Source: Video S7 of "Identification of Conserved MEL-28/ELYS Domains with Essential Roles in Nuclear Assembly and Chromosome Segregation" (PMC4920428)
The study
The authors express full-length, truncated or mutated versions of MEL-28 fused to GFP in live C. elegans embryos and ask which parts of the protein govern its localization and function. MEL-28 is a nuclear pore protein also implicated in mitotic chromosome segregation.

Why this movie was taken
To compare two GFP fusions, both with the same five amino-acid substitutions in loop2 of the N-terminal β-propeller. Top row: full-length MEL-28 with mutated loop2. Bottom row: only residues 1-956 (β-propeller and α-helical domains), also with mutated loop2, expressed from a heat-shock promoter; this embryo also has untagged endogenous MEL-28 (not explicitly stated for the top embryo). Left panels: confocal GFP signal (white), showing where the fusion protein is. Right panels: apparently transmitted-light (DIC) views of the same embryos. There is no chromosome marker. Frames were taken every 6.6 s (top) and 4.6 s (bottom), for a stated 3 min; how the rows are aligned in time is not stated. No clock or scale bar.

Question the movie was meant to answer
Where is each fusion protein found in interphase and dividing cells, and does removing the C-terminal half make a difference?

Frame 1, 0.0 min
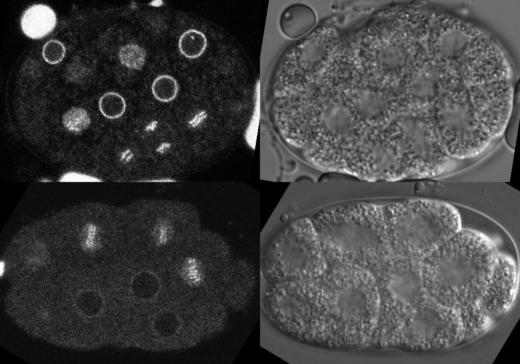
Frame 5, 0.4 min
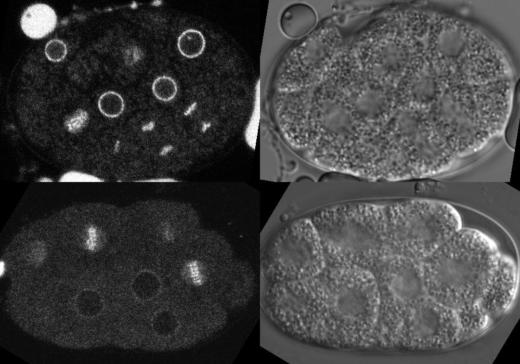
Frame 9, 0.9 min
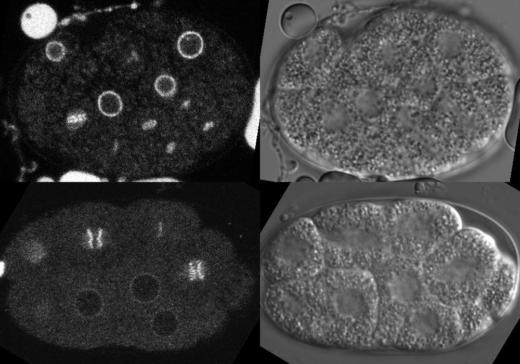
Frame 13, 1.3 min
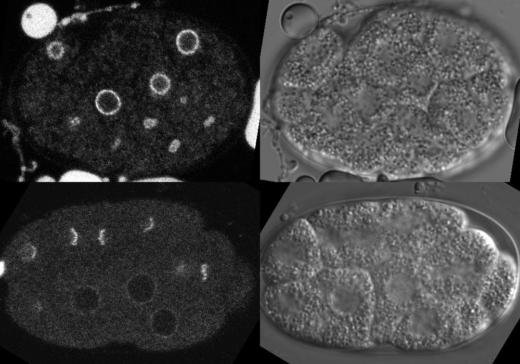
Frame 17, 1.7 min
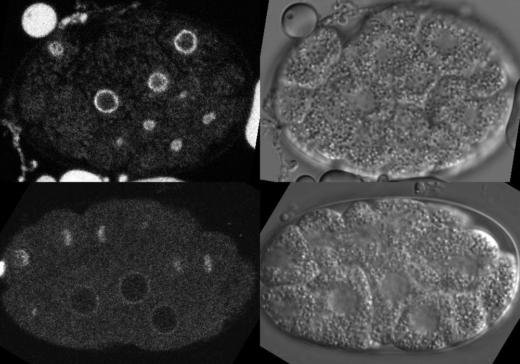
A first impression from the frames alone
Sister nuclei keep turning in the same direction after anaphase, with nearly parallel spindles. The frames show the line joining the early anaphase sisters tilting from roughly 60 degrees to the image horizontal at the start, to about 45 degrees at 0.9 min, about 35 degrees at 1.7 min and about 25 degrees at the end. The pair from the larger plate turns the same way, from roughly 50 to 30 degrees. A third pair turns by perhaps 10 degrees. The late pair turns only a few degrees during its short visible stretch. Lines between interphase nuclei turn only about 3 to 6 degrees, so whole-embryo rotation does not explain the larger changes. The four division axes also start within roughly 15 degrees of one another. These angles are rough estimates by eye. In other work on early worm embryos, chiral cortical flows skew AB-lineage spindles in a consistent direction, so this may be such a skew or a post-mitotic rearrangement by cell contacts. The notes do not mention it, and the fusion protein may have no part in it.

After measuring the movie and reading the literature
Newly separated sister nuclei swivel as cells settle
In one worm embryo the line joining two newly separated sister nuclei swings by about 30 degrees within three minutes and a neighbouring pair turns about half as far the same way, while one of two pairs in a second embryo turns the other way; the cause was not tested, and ordinary rearrangement after division is the likeliest reading.

The tests that would identify the cause are missing: no 3D data, membrane marker, lineage identity or perturbation. What can be judged is whether the turn is real and how unusual it looks.

Seen: in the top embryo 2 of 4 sister pairs turn clearly. The early anaphase pair goes from 60° to 26°, with 1.5° noise. The larger-plate pair goes from 46° to 28°. The third pair nets about 6° with one sister unseen for most of the movie, and the fourth 4° in four frames, so neither is informative. The near-parallel start, within 15°, holds. Three interphase nuclei rotate by 3.6° and the oil droplet barely moves, leaving about 30° and 14°. However, the line joining the two pairs also turns about 11°, so against that local frame the values are about 23° and 7°: only one pair is strong.

Focus is the obvious trap, because the plane drifts and is reset at frame 26. The first pair reads 27.2° before and 25.5° after with both sisters in section, so its movement is real in the image plane. The second loses a sister before the reset.

Cause, inferred: half to two-thirds of the first pair's turn comes after separation has nearly stopped, while furrows and contacts rearrange nearby. In the bottom embryo 1 of 2 pairs turns counter-clockwise by about 14° and 1 clockwise by about 17°. This speaks against one uniform sense, but the clockwise pair has a faint sister, 5 of 6 pairs overall share a screen sense, and different lineages could hide a common handedness.

Two-cell divisions checked the method: AB turned 45° in S9 and 65° in S4, recovering a known reorientation. P1 turned 24° in S4, but in S9 it rocked and netted only 8° from anaphase onset, so it is mixed evidence that non-chiral lineages turn this much. AB turning with a wild-type fusion shows the mutation is not required there; it was not tested at this stage.

The searched text and Figs 3, 5, S3 and S4 report no division axes. Published work gives AB-lineage skews of 10-38° through the first 11 divisions, a chiral torque basis and ring-driven rotation under compression. This is best filed as a later-looking case of a known kind. Mechanical settling is favoured at about 55%, with chiral skew at about 32% a live alternative. Lineage-resolved 3D tracking with a myosin perturbation would decide.

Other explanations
1. Chiral actomyosin skew of AB-descendant divisions: about 32%. For: AB-lineage skews of 10-18° in ABxx and 24-28° in ABa/ABp, reduced in nmy-2(ts); A and B turn alike. Against: lineage and viewing side unknown; skews decline with stage whereas A nets 23-30°. Not tested.
2. Ring-driven long-axis alignment, in compressed embryos: about 10%. Embryos lie between agarose and coverslip; compression was not measured.
3. Focal drift, tilted axis or rolling: about 3% for A (both sisters in section throughout, continuous across the reset; A2 moves about 17-18 px). About 25% as a large contributor for B and more for C.
4. Loop2 fusion as cause: low, but not tested at this stage. AB turns by 45° in S9 (wild-type fusion) and 65° in S4 (mel-28/+, loop2mut), which only shows that turning does not need the mutation at AB.

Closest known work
PMC7394549 (opened by passages): nearest. Spindle skews in the first 11 divisions, AB lineage mean 21°, P/EMS 2.3°, AB skews reduced in nmy-2(ts). Same: the sister axis turns by tens of degrees. Differs: identified early cells, spindle poles, 3D, ending with cytokinesis. Left as new: one unidentified pair at an apparently later stage, continuing into nuclear reformation.
PMC4269833 (opened by passages): ABa/ABp skew of about 20° from chiral torques, 4-cell stage.
PMC11194556 (opened by passages): ring-driven rotation in compressed AB.
Seen only as search results: PMC5769634, PMC9148568 (contacts and eggshell geometry set cell arrangement); PMC6959978 (telophase correction in mouse epidermis).

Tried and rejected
Focal drift for A: rejected, no jump at refocus. Whole-embryo rotation: too small. Automatic tracking of B merged its sisters, redone with hand seeds. N4 was lost by the ring fit, so the three-nucleus fit is used. Individual plate tilts become uninformative as nuclei round up. I had discarded the S9 P1 value at f521 as a bad fit; rechecking shows two real plates at -19°, so the earlier claim of a 30° P1 turn in S9 is withdrawn. The earlier claim that most of A's turn follows the end of separation is narrowed to half to two-thirds. S9 AB dips out of focus between f467 and f491. S5 was viewed only: faint and too early.

